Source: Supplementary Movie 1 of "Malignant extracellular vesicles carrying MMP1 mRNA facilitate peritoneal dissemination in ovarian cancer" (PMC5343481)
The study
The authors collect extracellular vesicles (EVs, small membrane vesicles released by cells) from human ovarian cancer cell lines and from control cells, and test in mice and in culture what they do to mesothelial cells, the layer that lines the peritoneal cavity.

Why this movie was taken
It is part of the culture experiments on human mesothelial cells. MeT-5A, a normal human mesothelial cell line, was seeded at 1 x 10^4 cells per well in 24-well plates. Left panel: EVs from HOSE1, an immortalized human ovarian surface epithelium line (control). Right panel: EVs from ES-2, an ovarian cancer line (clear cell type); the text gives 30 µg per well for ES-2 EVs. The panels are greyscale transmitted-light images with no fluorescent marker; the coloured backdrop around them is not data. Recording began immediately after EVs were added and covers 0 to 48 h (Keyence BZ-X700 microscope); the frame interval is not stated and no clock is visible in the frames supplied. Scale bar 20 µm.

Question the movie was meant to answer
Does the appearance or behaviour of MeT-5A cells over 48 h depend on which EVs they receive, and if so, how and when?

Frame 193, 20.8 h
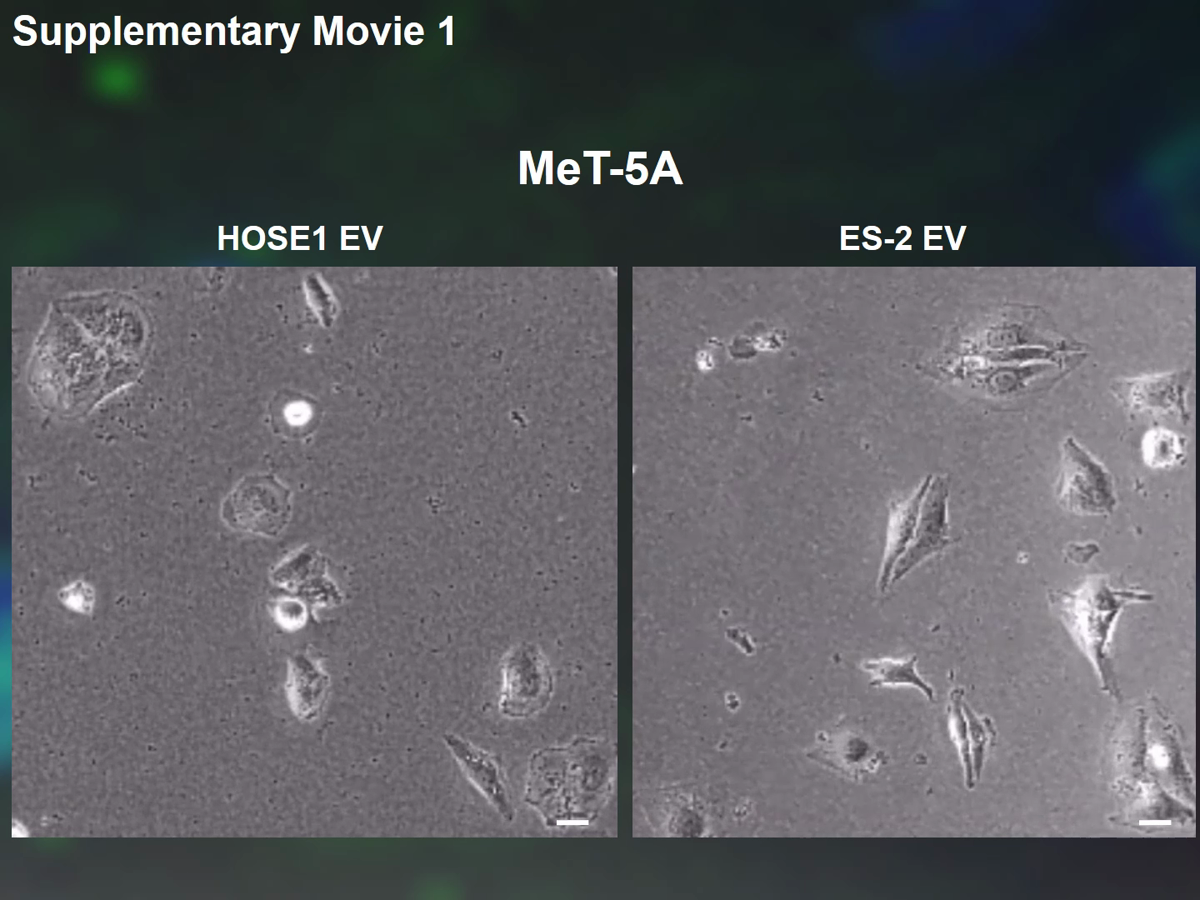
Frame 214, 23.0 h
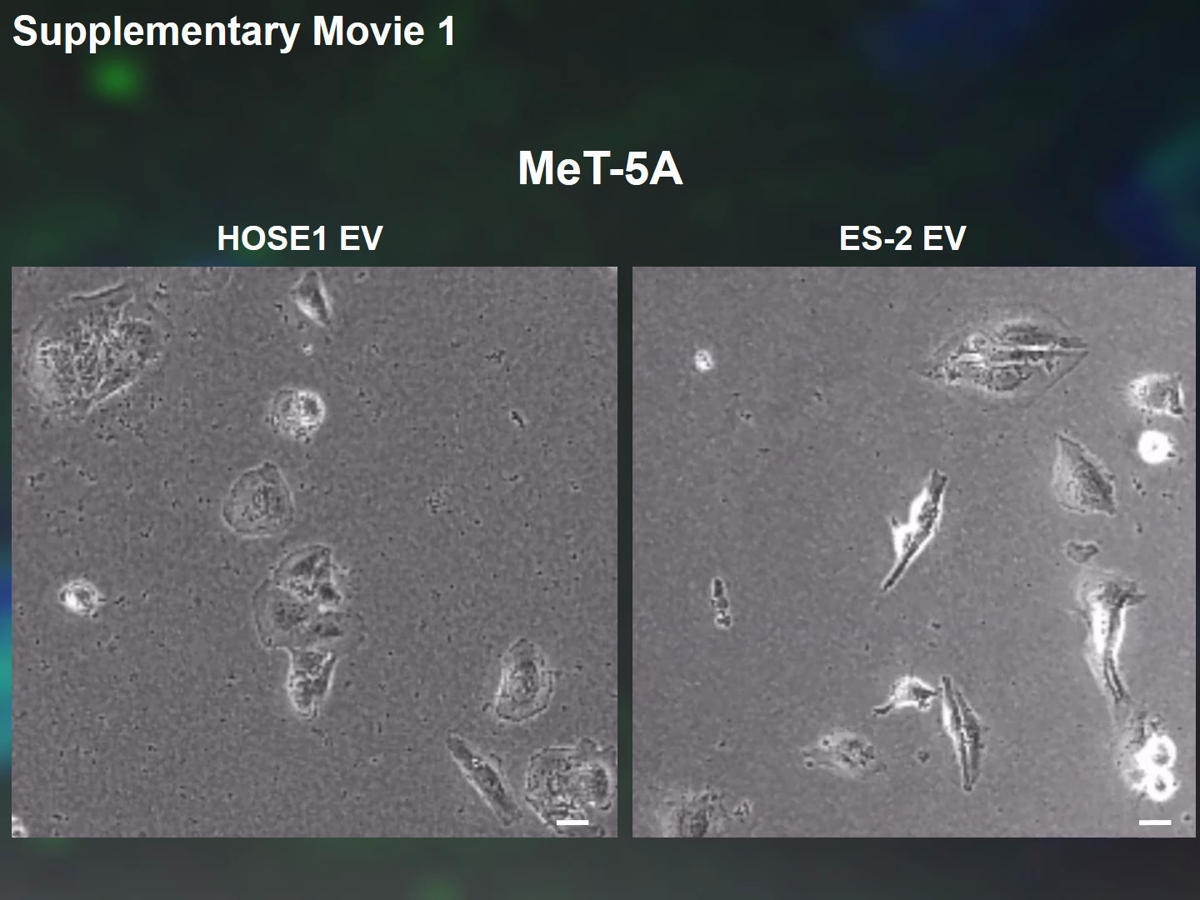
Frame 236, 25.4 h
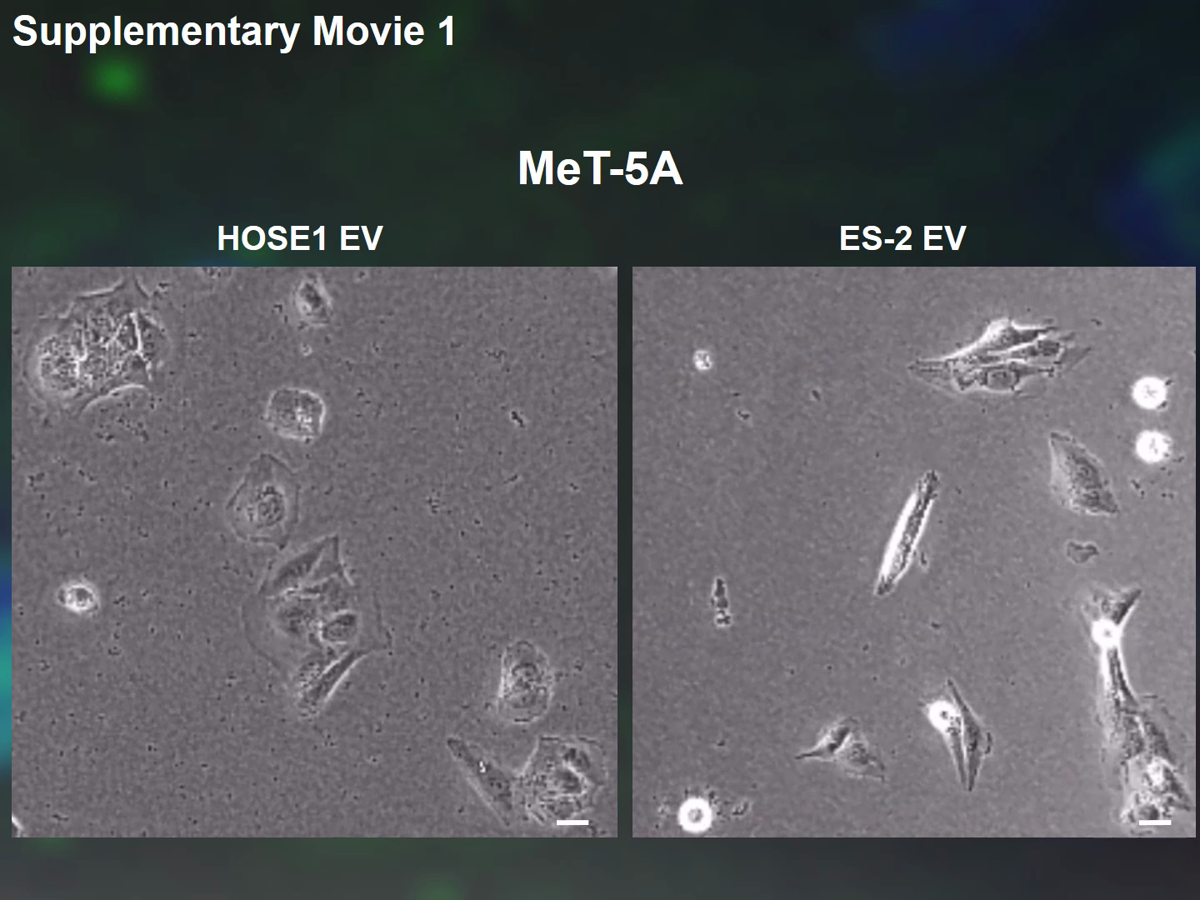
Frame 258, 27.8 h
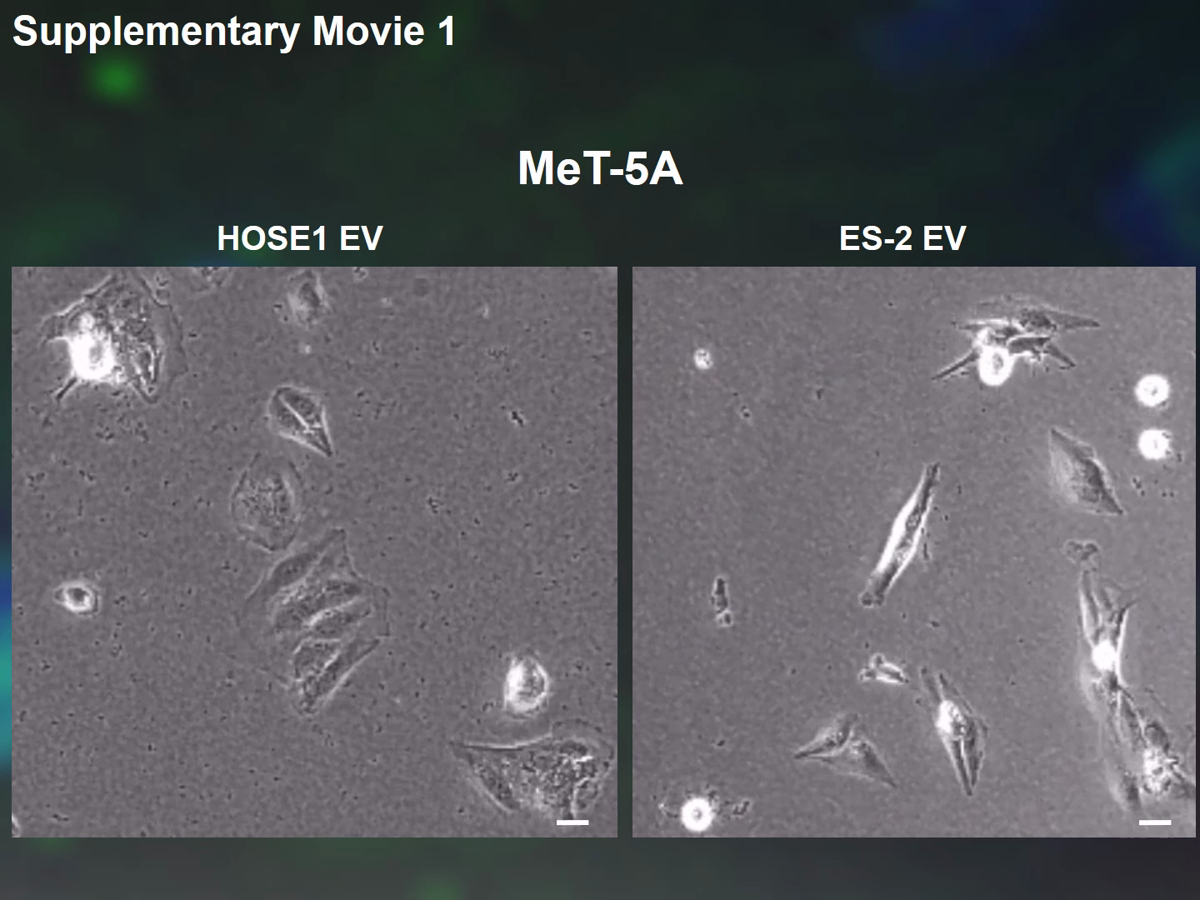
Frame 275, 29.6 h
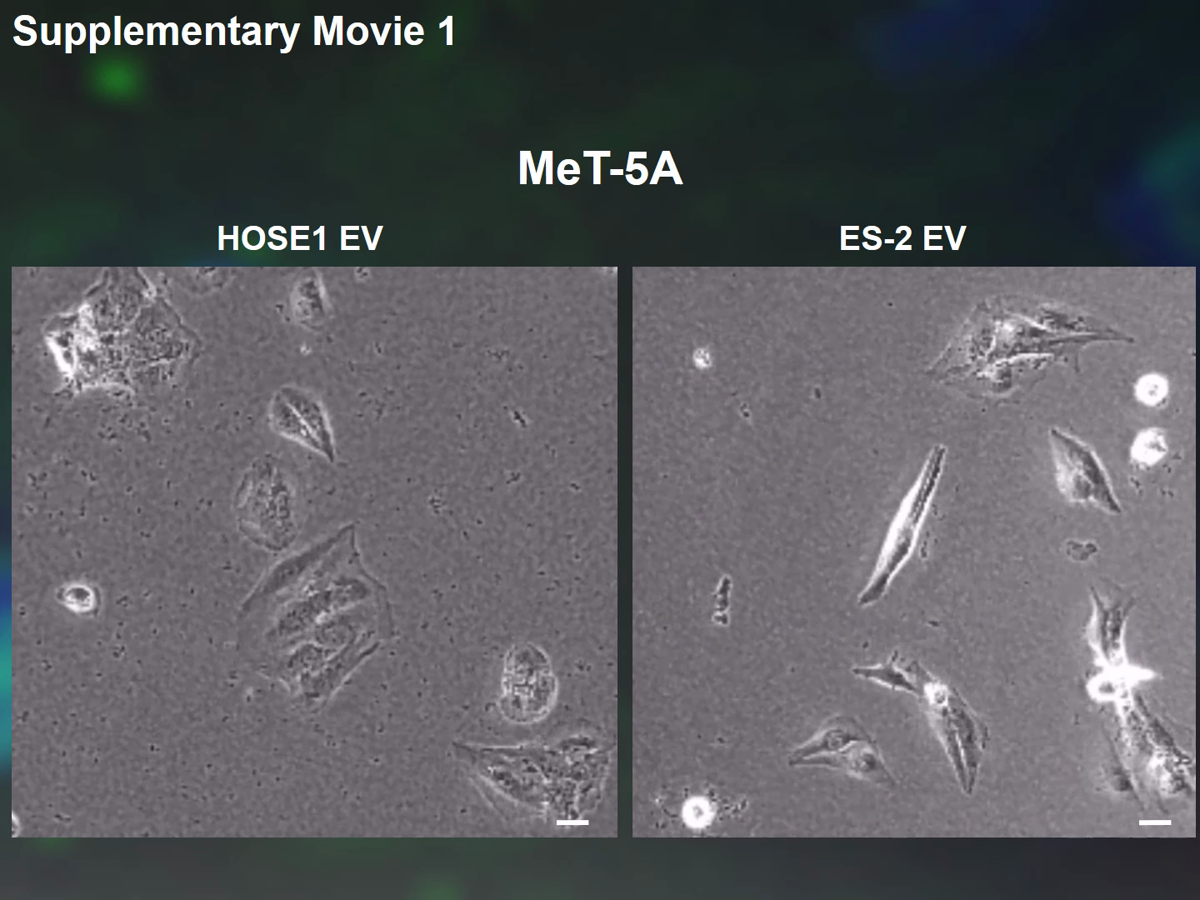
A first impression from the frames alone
Prolonged rounding ends within a shared window that does not follow order of entry. Seen: the lower right-edge cell rounds first (about frame 190). The other three are round by about frame 229, while other ES-2-treated cells divide normally. All four leave the round state between about frames 267 and 297, roughly 5 h of culture at 10 min per frame. The oldest is not the first to leave, and time spent round ranges from about 7 to 14 h. Known: cells held in mitosis usually slip or die after variable, cell-specific times. Inference: clustered entry and exit hint at a cue shared across the well (EV exposure time, loss of a survival signal, medium change) rather than four independent failures. Four cells in one field is very few, and mitotic state is not shown.

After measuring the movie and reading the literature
Long-rounded cells share no proven common exit
In one field of human lining cells given cancer-cell vesicles, five cells stayed rounded for 7 to 14 hours and four of the five then appeared to die, but the similar end times of the first four are no tighter than chance can explain and the fifth rounded and died later.

The tests that would settle this, a chromatin marker, a caspase dye, more fields and a shifted time of vesicle addition, cannot be run on this movie. Those that can be run do not support a shared cue.

Four MeT-5A cells in the ES-2 well do round up, stay round for hours, and leave that state close together. A clock in one frame and the count of distinct images put 0 h at frame 153, with an image every 20 minutes. The cells round at 6.0, 10.7, 10.7 and 11.3 h and leave at 20.3, 23.0, 22.3 and 18.7 h. Three are clean. The fourth lies on other cells, and the claim that the oldest is not the first to leave rests on it alone; among the clean three, the first in is the first out.

Three of the four rounded within 40 minutes of each other, so independent clocks would also give loosely grouped exits. Shuffling durations among entries gives P = 0.083 for the four and 0.33 for the clean three. The exits differ in kind: one of four flattens again and three appear to die. A fifth cell was left out. It rounds at 23.7 h and collapses at 31.3-32.7 h, so only four of five long-rounded cells fit the window (P = 0.12). No brightness or focus step marks it, and other cells divide through it. Against my reading, the four-cell spread is the smallest attainable, jitter lowers P to 0.04, and so few cells give little power.

The better account is separate bouts of prolonged rounding, probably mitotic, each ended by slippage or death after its own delay, as PMC3006339 found in drug-arrested cells. Mitosis, death and any role of ES-2 vesicles are inferred. By hand count, rounding of seven hours or more occurs in 5 of 11 ES-2 episodes and 0 of 5 HOSE1 episodes, not a full census or a significant difference. One HOSE1 cell, round from the start, stayed compact for about 27 h. Movie 2 cannot follow single cells; its ES-2 layer opens gradually, and bright cells increase with HOSE1 too.

The source paper reports spindle shape, gaps and bulk caspase at 48 h and equal vesicle uptake. I found no rounding duration or exit timing there, in the supplement or in the reviews. Tumour vesicles killing mesothelial cells is known elsewhere (PMC8161093). What is left is a small lead from five cells in one field.

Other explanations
Probabilities overlap where stated.
1. Well-wide cue ending rounding at about 19-23 h. ~10%. For: minimum exit range for 4 cells; earlier entrants stay round longer (Spearman -0.95, p 0.05, n=4; -0.87, p 0.054, n=5), partly built in because duration contains entry. Against: fifth cell; opposite fates; divisions in the same window; Movie 2 gradual. Untested: shifted EV addition.
2. Handling, medium change, light or focus event. ~3%. For: another assay changes medium 6 h after EVs (Fig 5e). Against: no step or focus break in the window.
3. Apoptotic or detachment rounding rather than mitosis, for at least some cells. ~30%, overlaps the best reading. For: raised bulk caspase-3/7 at 48 h; 4 of 5 end in apparent death. Against: stable smooth round phase of 12 h; B re-spreads. Untested: caspase dye.
4. Light-induced mitotic prolongation. ~7%. Against: the opened paper (PMC10620154) shows minutes (20 to 29) with strong fluorescence light; here transmitted light, and HOSE1 cells divided.
5. Local neighbour effect. ~5%. Against: A and B are adjacent but enter 4.7 h apart and end differently; C and D are distant.
6. Poor attachment after seeding. ~5%. For: one HOSE1 cell stays compact from 0 to ~27 h. Against: A, B, C and E rounded up from a spread state.

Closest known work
PMC3006339 (opened), nearest: drug-arrested cells filmed in phase contrast; death and slippage compete independently, arrest lasting 12-30 h on average by line. Same: long rounding ending in re-spreading or death. Differs: drug arrest, cancer lines. Left as new: only that 5 MeT-5A cells in one ES-2 EV field show similar long rounding.
PMC8161093 (opened): colorectal cancer EVs cause mesothelial caspase-3 activation, apoptosis and detachment; endpoint assays, no rounding times found.
PMC7968157 (opened): ovarian cancer EVs make MeT-5A spindle-like at 72 h; no mitosis or death timing found.
PMC10620154 (opened): light prolongs mitosis by minutes.
PMC4891019 (opened): chrysotile causes cytokinesis failure in RPE-1 and LC-HK2.
PMC5997697 (not opened, abstract): kinetics of death versus slippage in RKO cells.

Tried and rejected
Illumination, drift or focus event as cause: none found. Clustering beyond chance: not shown with 3, 4 or 5 cells, though tests are weak. Automatic tracking: recovered A, B, C, lost D and most of E on other cells, and counted debris, so no full census. A gradient-based footprint measure failed for C (it took in the panel border) and was not used. Two bright floating HOSE1 bodies (~26-36 h) may be dead cells, so death is not confined to ES-2. Movie 2 as a repeat: single cells unresolved. Searches for EV-induced mitotic arrest gave no match; absence in three title/abstract searches is not proof.

